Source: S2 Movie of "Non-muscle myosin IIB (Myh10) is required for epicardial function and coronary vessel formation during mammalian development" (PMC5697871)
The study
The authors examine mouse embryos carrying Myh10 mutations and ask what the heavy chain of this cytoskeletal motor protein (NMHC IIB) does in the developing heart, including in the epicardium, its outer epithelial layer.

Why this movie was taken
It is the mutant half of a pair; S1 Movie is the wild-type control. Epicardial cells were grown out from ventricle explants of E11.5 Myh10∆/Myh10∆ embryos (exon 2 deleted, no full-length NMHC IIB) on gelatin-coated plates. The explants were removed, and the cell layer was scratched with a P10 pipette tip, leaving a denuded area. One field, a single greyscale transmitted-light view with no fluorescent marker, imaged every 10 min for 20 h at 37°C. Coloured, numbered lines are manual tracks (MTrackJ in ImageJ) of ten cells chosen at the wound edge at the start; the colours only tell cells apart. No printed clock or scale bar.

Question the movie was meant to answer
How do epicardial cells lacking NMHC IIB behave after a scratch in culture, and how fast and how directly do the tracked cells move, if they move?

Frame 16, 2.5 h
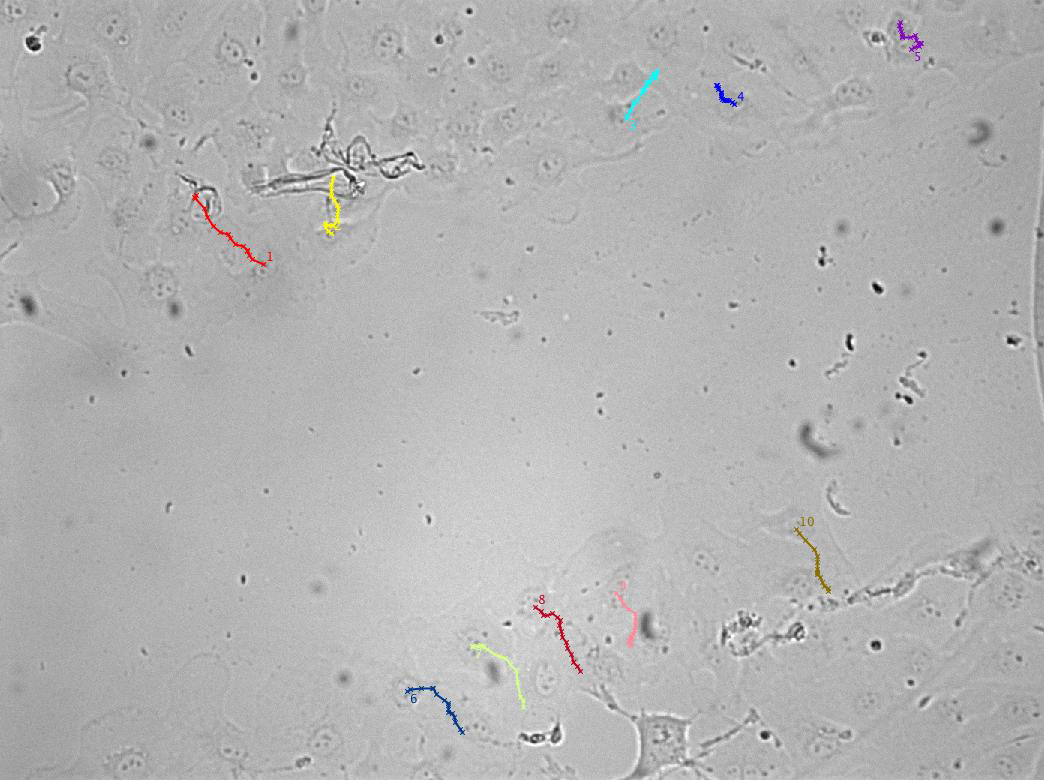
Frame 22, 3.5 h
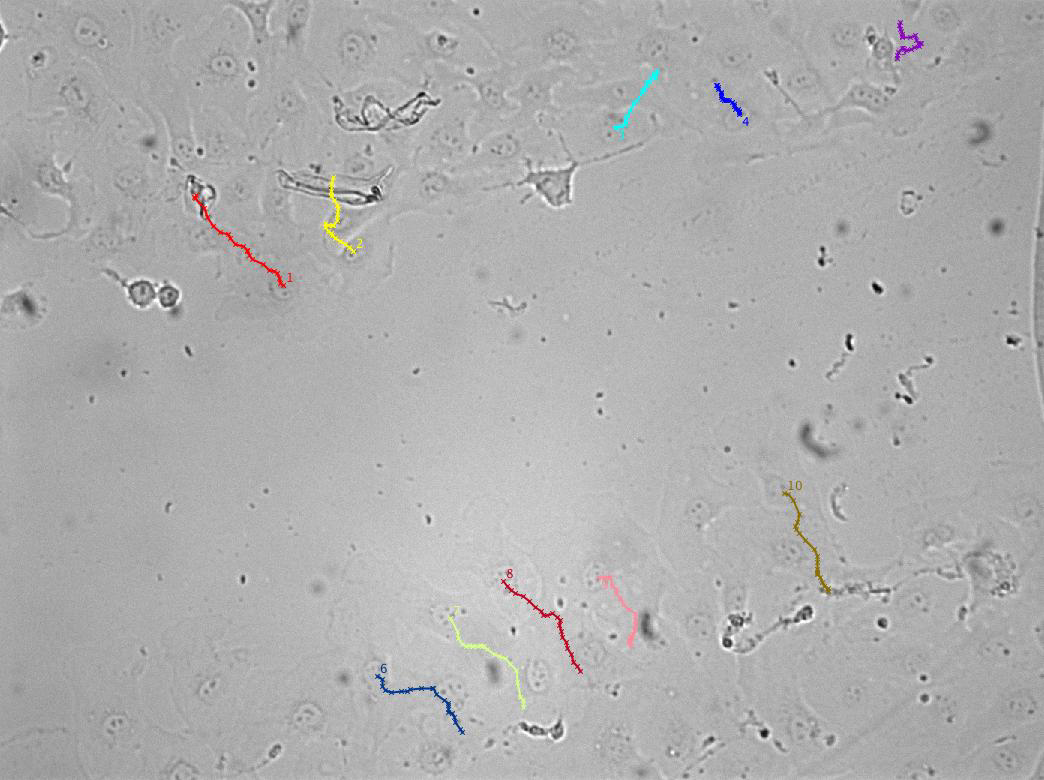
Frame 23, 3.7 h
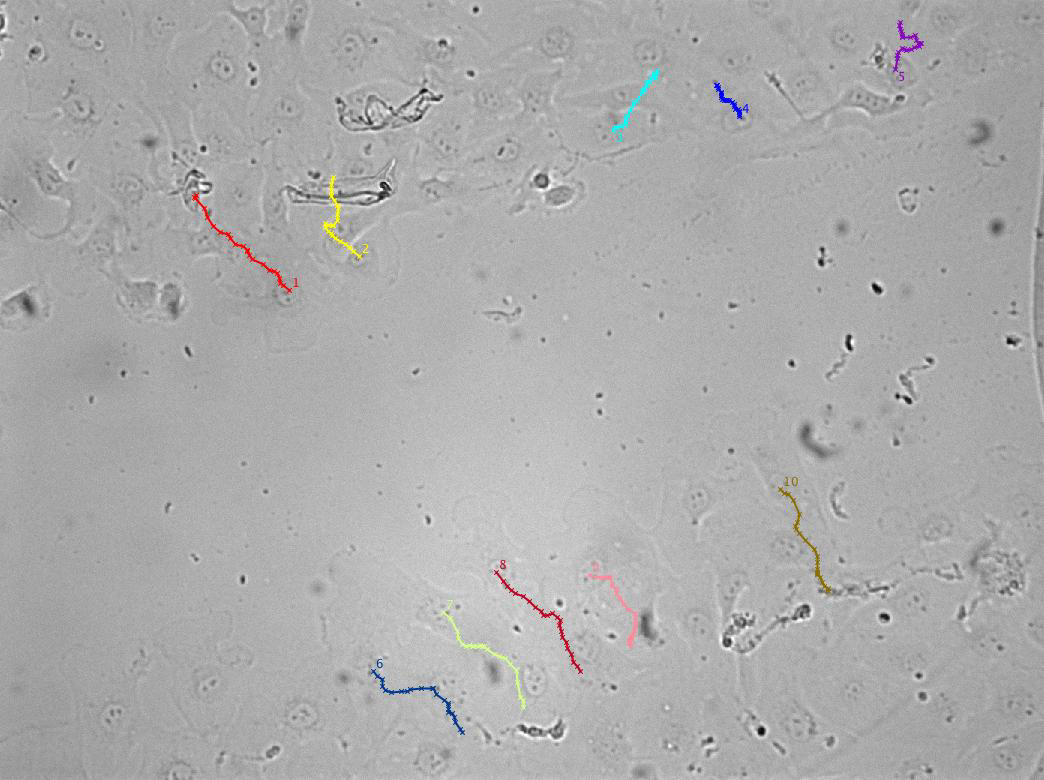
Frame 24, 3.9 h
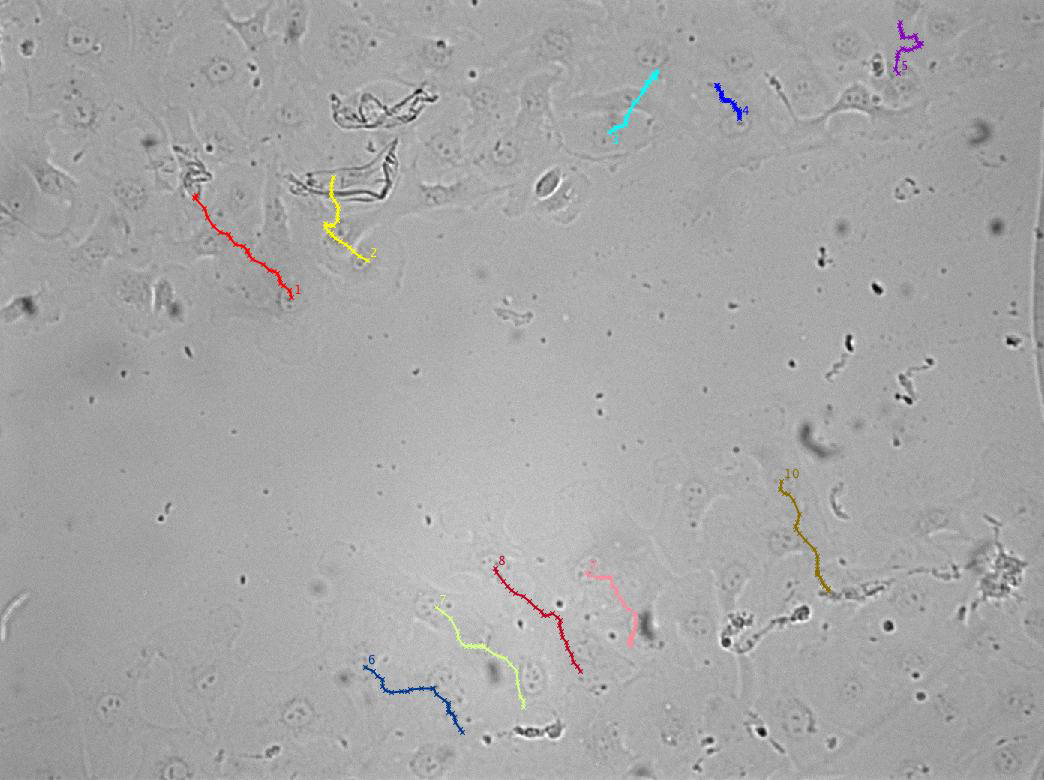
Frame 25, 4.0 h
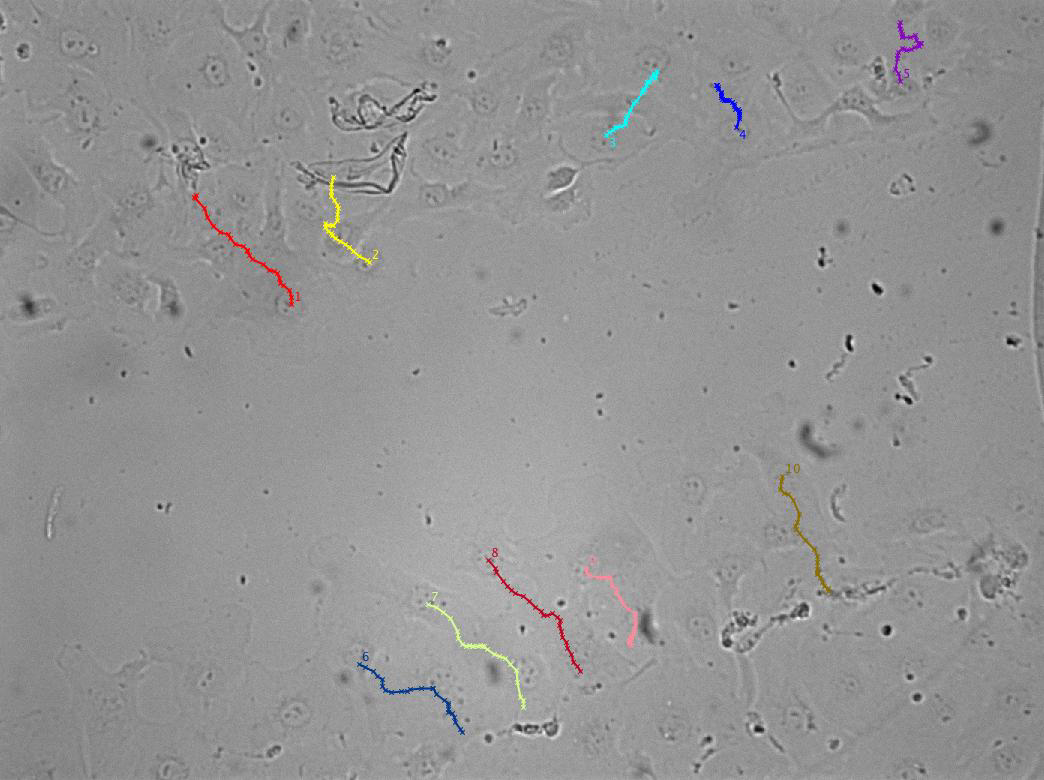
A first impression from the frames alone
Cell 2's early stall coincides with a large debris flake landing on its front, which then moves rearward. Frames: a folded flake drifts through the gap at 1.0 h and touches the front of cell 2 at 1.7 h, when the track stops advancing. By 2.2-2.5 h the flake lies over and then behind the nucleus, and by 3.4 h cell 2 is moving again. The notes treated this stall as cell behaviour. Inference: the flake may have loaded or blocked the lamella, and dorsal retrograde actin flow may have carried it backward, as such flow is known to carry surface-bound particles. If so, this pause should not count as IIB-related loss of persistence, and the flake's rearward movement is an accidental readout of force or flow in IIB-deficient cells. Medium currents could also have moved the flake, because it drifted freely before landing.

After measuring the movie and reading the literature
Drifting debris passes over a briefly pausing cell
A sheet of debris already drifting through the dish passed over one moving heart-surface cell just as that cell paused; two other loose pieces drifted the same way, one of them over bare surface, and most untouched cells paused as deeply at some time, so the event says little about the missing motor protein.

The first reader saw cell 2, an epicardial cell lacking myosin IIB, stall as a debris flake landed on its front and moved rearward, and suggested that the flake blocked the cell and that actin flow carried it.

First, what could not be tested: this is one event in 1 of 10 tracked cells; the control movie offers no comparable landing in the 32 frames viewed; and nothing in these files measures medium flow or actin flow directly.

The coincidence is real. The flake reaches the lamella at frame 11 (1.7 h), covers the nucleus in frames 12-14 and is behind it by frame 16. Cell 2, advancing about 6 px per frame, almost stops in frames 10-12. The stop is brief: the nucleus advances again from about frame 13, still covered (by eye), while the marker lags. A slight left turn comes before contact.

The rearward ride does not need actin flow. The flake was moving before contact and slowing along an up-right arc. Three of 3 loose pieces that could be followed moved up-right, and a fragment over bare gap slowed and turned over the same frames before parking. That is the finding's own refutation test. Fixed specks show no stage drift. Against this, the apex rose faster on the cell (38 against 30 px per frame) while the fragment did not speed up, and a fourth, initially stationary object later moved left and down beside a cell edge. A minor actin contribution is therefore not excluded. Speed alone cannot decide, because published bead transport is similar.

Blocking is harder to exclude. Against it, the other flake crossed 2 cells and stopped neither, the front lies further forward afterwards, and 40-min pauses as deep occur in 8 of 9 other mutant and 4 of 4 usable control tracks. For it, the timing matches, the front is hidden in frames 10-12, and an 80-min slow spell of this depth occurs in only 1 of 9 other mutant tracks, though in 3 of 4 controls. I give blocking about 15%.

The consequence is small. Dropping these frames moves cell 2's directness from 0.71 to 0.74, and the paper finds no difference between 270 mutant and 240 control cells. It does not discuss the flakes in the passages searched, though they are visible in Fig 9D; S6 Fig does not bear on them.

Verdict: a real coincidence, overstated in duration, best read as drifting debris over a pausing cell.

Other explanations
(a) Dorsal actin flow carried the flake: about 5%, perhaps adding to drift at frames 11-12. For: direction; faster apex on the cell; speed of 29-38 px/10 min, about 2.5-3.4 µm/min at 0.88 µm/px from the Fig 9 scale bar, near the published bead speed 46.6 nm/s, 2.8 µm/min. Against: similar speed before contact; similar motion over bare gap; the flake's tail was still over the gap while it moved; it travelled past the nucleus onto other cells. Rotation can also shift the apex.
(b) The flake briefly loaded or blocked cell 2: about 15%. For: timing; the front is hidden in frames 10-12. Against: turn before contact, front further forward afterwards, recovery while covered, no stop in 2 of 2 cells under flake 1.
(c) Marker error prolongs the apparent stall: likely contributor. Frame 13 marker y 223, nucleus about 230.
(d) A neighbour's nucleus moves in behind cell 2 at about frames 11-18 (by eye); cause untested.
(e) An IIB-specific persistence defect: not supported; controls pause too and the paper finds no group difference.

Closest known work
PMC5299216 (passages opened), nearest: coated beads on fibroblast lamellipodia move rearward at 46.6 nm/s, mainly by actin polymerisation. Same: rearward motion of an object at the cell front. Differs: bound beads against a loose flake already moving. PMC2797395 (passages opened): IIA and IIB have opposite roles in lamellipodium extension; it cites raised actin flow in IIB-knockout growth cones. PMC12849310 (passages opened): beads on detached Dictyostelium cells show no net displacement despite cortical flow. PMC5697871 (source): same movie, event not mentioned. Left as new: nothing biological, only an unreported local contamination event.

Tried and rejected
Rotating-template tracking jumped to flake 1 (knot, after frame 12) and to a fixed speck (fragment, after frame 10); motion-energy centroids were used instead. Kymographs through the lamella were swamped by the flake in the key frames. Cell 2's directness without frames 11-18 rises only from 0.71 to 0.74. The control orange track was dropped (60 missing points). A census of moving objects was too cluttered by attached specks to give a wider drift count. A small particle in the gap at frames 12-14 also seems to move up, but its identity between frames is uncertain, so it is not counted. Track lengths come from rendered overlays and carry vertex noise.

